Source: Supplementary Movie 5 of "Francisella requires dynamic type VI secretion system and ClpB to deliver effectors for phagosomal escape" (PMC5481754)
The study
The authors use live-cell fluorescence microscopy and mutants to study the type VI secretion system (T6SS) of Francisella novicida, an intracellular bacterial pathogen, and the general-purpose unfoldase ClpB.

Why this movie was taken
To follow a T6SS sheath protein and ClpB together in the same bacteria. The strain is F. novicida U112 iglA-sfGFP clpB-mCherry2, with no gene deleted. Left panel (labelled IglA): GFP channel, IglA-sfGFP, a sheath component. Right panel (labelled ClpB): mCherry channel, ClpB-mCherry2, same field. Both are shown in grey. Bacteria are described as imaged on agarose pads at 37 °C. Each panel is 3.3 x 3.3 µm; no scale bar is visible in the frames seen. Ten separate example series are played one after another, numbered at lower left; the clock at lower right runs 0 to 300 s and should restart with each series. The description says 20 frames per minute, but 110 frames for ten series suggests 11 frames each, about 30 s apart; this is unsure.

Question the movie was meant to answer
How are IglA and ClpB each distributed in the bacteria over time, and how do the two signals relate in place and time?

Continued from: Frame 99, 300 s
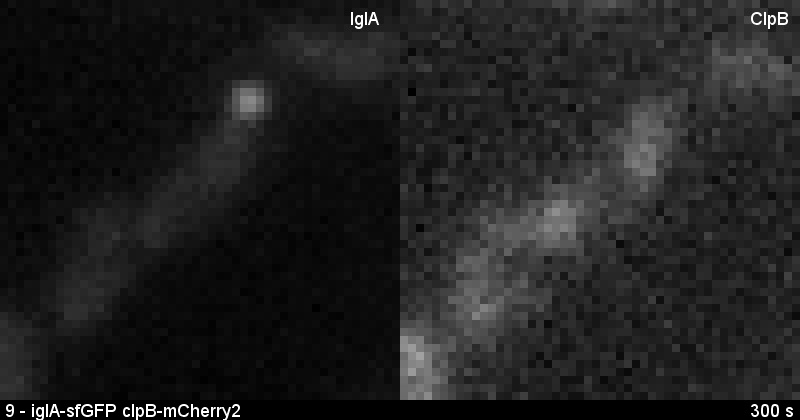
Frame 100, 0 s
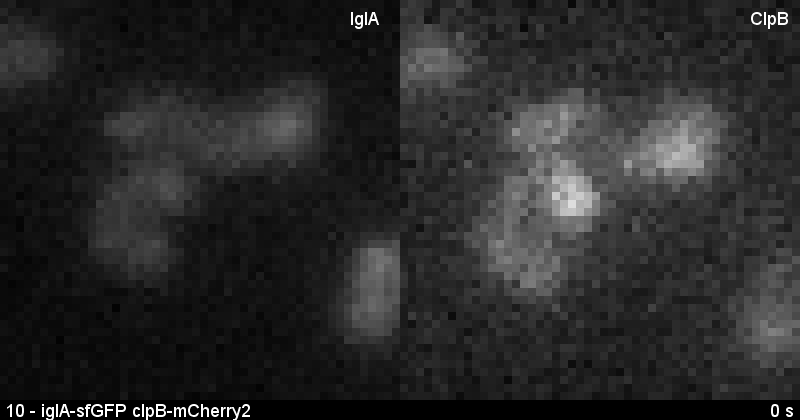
The tenth series opens on new bacteria that appear to be between sheath cycles, so the loss of the ninth cell's polar focus is not disassembly. IglA is dispersed in every cell, with no compact focus and no clearly drained cytoplasm.

In the elongated upper cell, or two cells end to end, IglA and ClpB are both broadly enriched toward one end, weaker at the other, and ClpB is nearly absent between. Nucleoid exclusion, perhaps stronger for the large ClpB hexamer, could produce this, though a late sheath remnant still holding ClpB is also possible. The curved lower cell is different: ClpB is concentrated at the end touching its neighbour, where IglA is only slightly brighter, so that ClpB is probably on another substrate or a nearly spent sheath.

The cell at the right edge has plentiful IglA but modest ClpB, again showing that the two levels vary independently. Recruitment at either ClpB-rich end would be a weak test unless a sharp IglA focus forms first.

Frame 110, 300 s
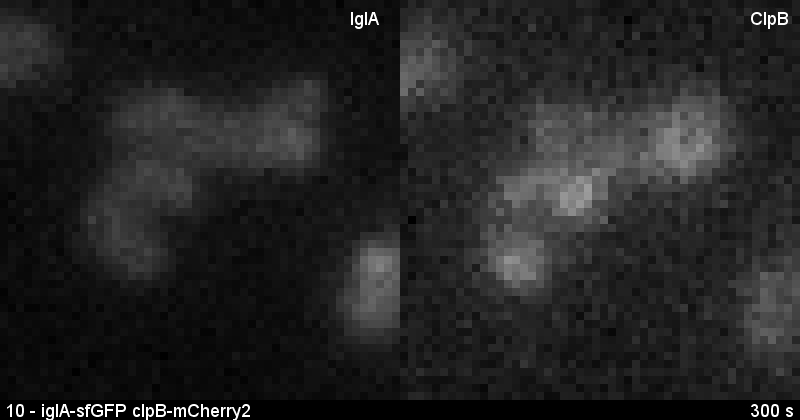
The curved lower cell completes a whole sheath cycle at its free end, away from its initial ClpB patch, so ClpB was not simply waiting there. IglA gathers there by 30 s and forms an elongated sheath by 60 s that lengthens by 90 s and almost empties the cytoplasm. ClpB is somewhat enriched at that pole at 60 s but spread out again at 90 s, so it is not stably bound to the extended sheath. By 120 s IglA has shortened to a compact spot with ClpB intense on it, among the clearest evidence that contraction, rather than assembly, creates the ClpB target.

Disassembly is quick: IglA is weaker by 180 s, a trace at 240 s and dispersed by 300 s, while ClpB stays focused to 210 s and then declines and spreads.

At 90 s the junction-end ClpB patch remains although IglA has drained away, making the spent sheath I suggested there unlikely. The upper cell keeps broad, ClpB-rich ends without a sheath. Across the series, ClpB's consistent partner is the late sheath, though only a ClpB mutant could show it is required.

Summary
*Francisella* cycles IglA between a free cytoplasmic pool and a T6SS sheath, and ClpB joins the sheath late. Most cells begin with dispersed IglA. During assembly, IglA gathers into a focus or short elongated sheath, usually at a pole, as reported for *F. novicida* (PMC5924787), and drains the cytoplasm while ClpB has no stable matching focus. In seven series the sheath then shortens, from about 1.7 to 2.0 times as long as wide to 1.2 to 1.4, in the same 30 s step in which ClpB appears on it: by 90 s in series 2, 3, 7 and 9, by 120 s in series 10, by 150 s in series 6 and by 210 s in series 1. This is probably contraction. IglA then fades over one to several minutes as its pool refills and ClpB spreads out again, so subunits are apparently reused; series 4 goes from assembly at 30 s to near-complete dispersal by 210 s. ClpB, known as an unfoldase, probably drives this disassembly. In other species, ClpV does this job.

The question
The movie answers this largely. IglA alternates between a pool and a focus, whereas ClpB is patchy and diffuse, then concentrates transiently on an existing IglA focus. ClpB arrives after substantial assembly in every well-followed cycle, also where shape is uninformative: series 4 (60 to 90 s), 5 (180 to 210 s) and 8 (90 to 120 s). Series 5 shows both stages at 300 s, with one focus rich in ClpB and another without. Contraction as the trigger is likely but not proven, because 30 s steps, tilted sheaths and coarse pixels hide it. With no mutant here, this movie cannot show that ClpB is required. The study's Supplementary Movie 4 points that way: about 96% of IglA foci in ∆*clpB* cells are still in place 120 s later, against about 65% in wild type.

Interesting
First, ClpB forms patches without IglA foci, some shifting (series 4) and some persistent (lowest cell, series 8). They could be aggregates being rescued or cytoplasm outside the nucleoid. I am confident of the patches, not their cause; a DNA stain, an aggregate marker and mild heat shock would help.

Second, some IglA foci outlast ClpB (300 s in series 7 and 9), and series 6 builds a sheath at the pole where an earlier focus faded. Remnants might be poorly unfolded, or a persistent baseplate might allow site reuse. Confidence is moderate for remnants, low for reuse; a labelled baseplate protein and longer movies would test it.

Third, the cell body loses ClpB signal as ClpB loads (90 s in series 7, 210 s in series 5) while other cells keep theirs, so a sheath may occupy much of the cell's ClpB and compete with aggregate rescue. Redistribution is fairly convincing, competition speculative. Titrating ClpB and measuring disassembly rate, with and without heat stress, would test it.

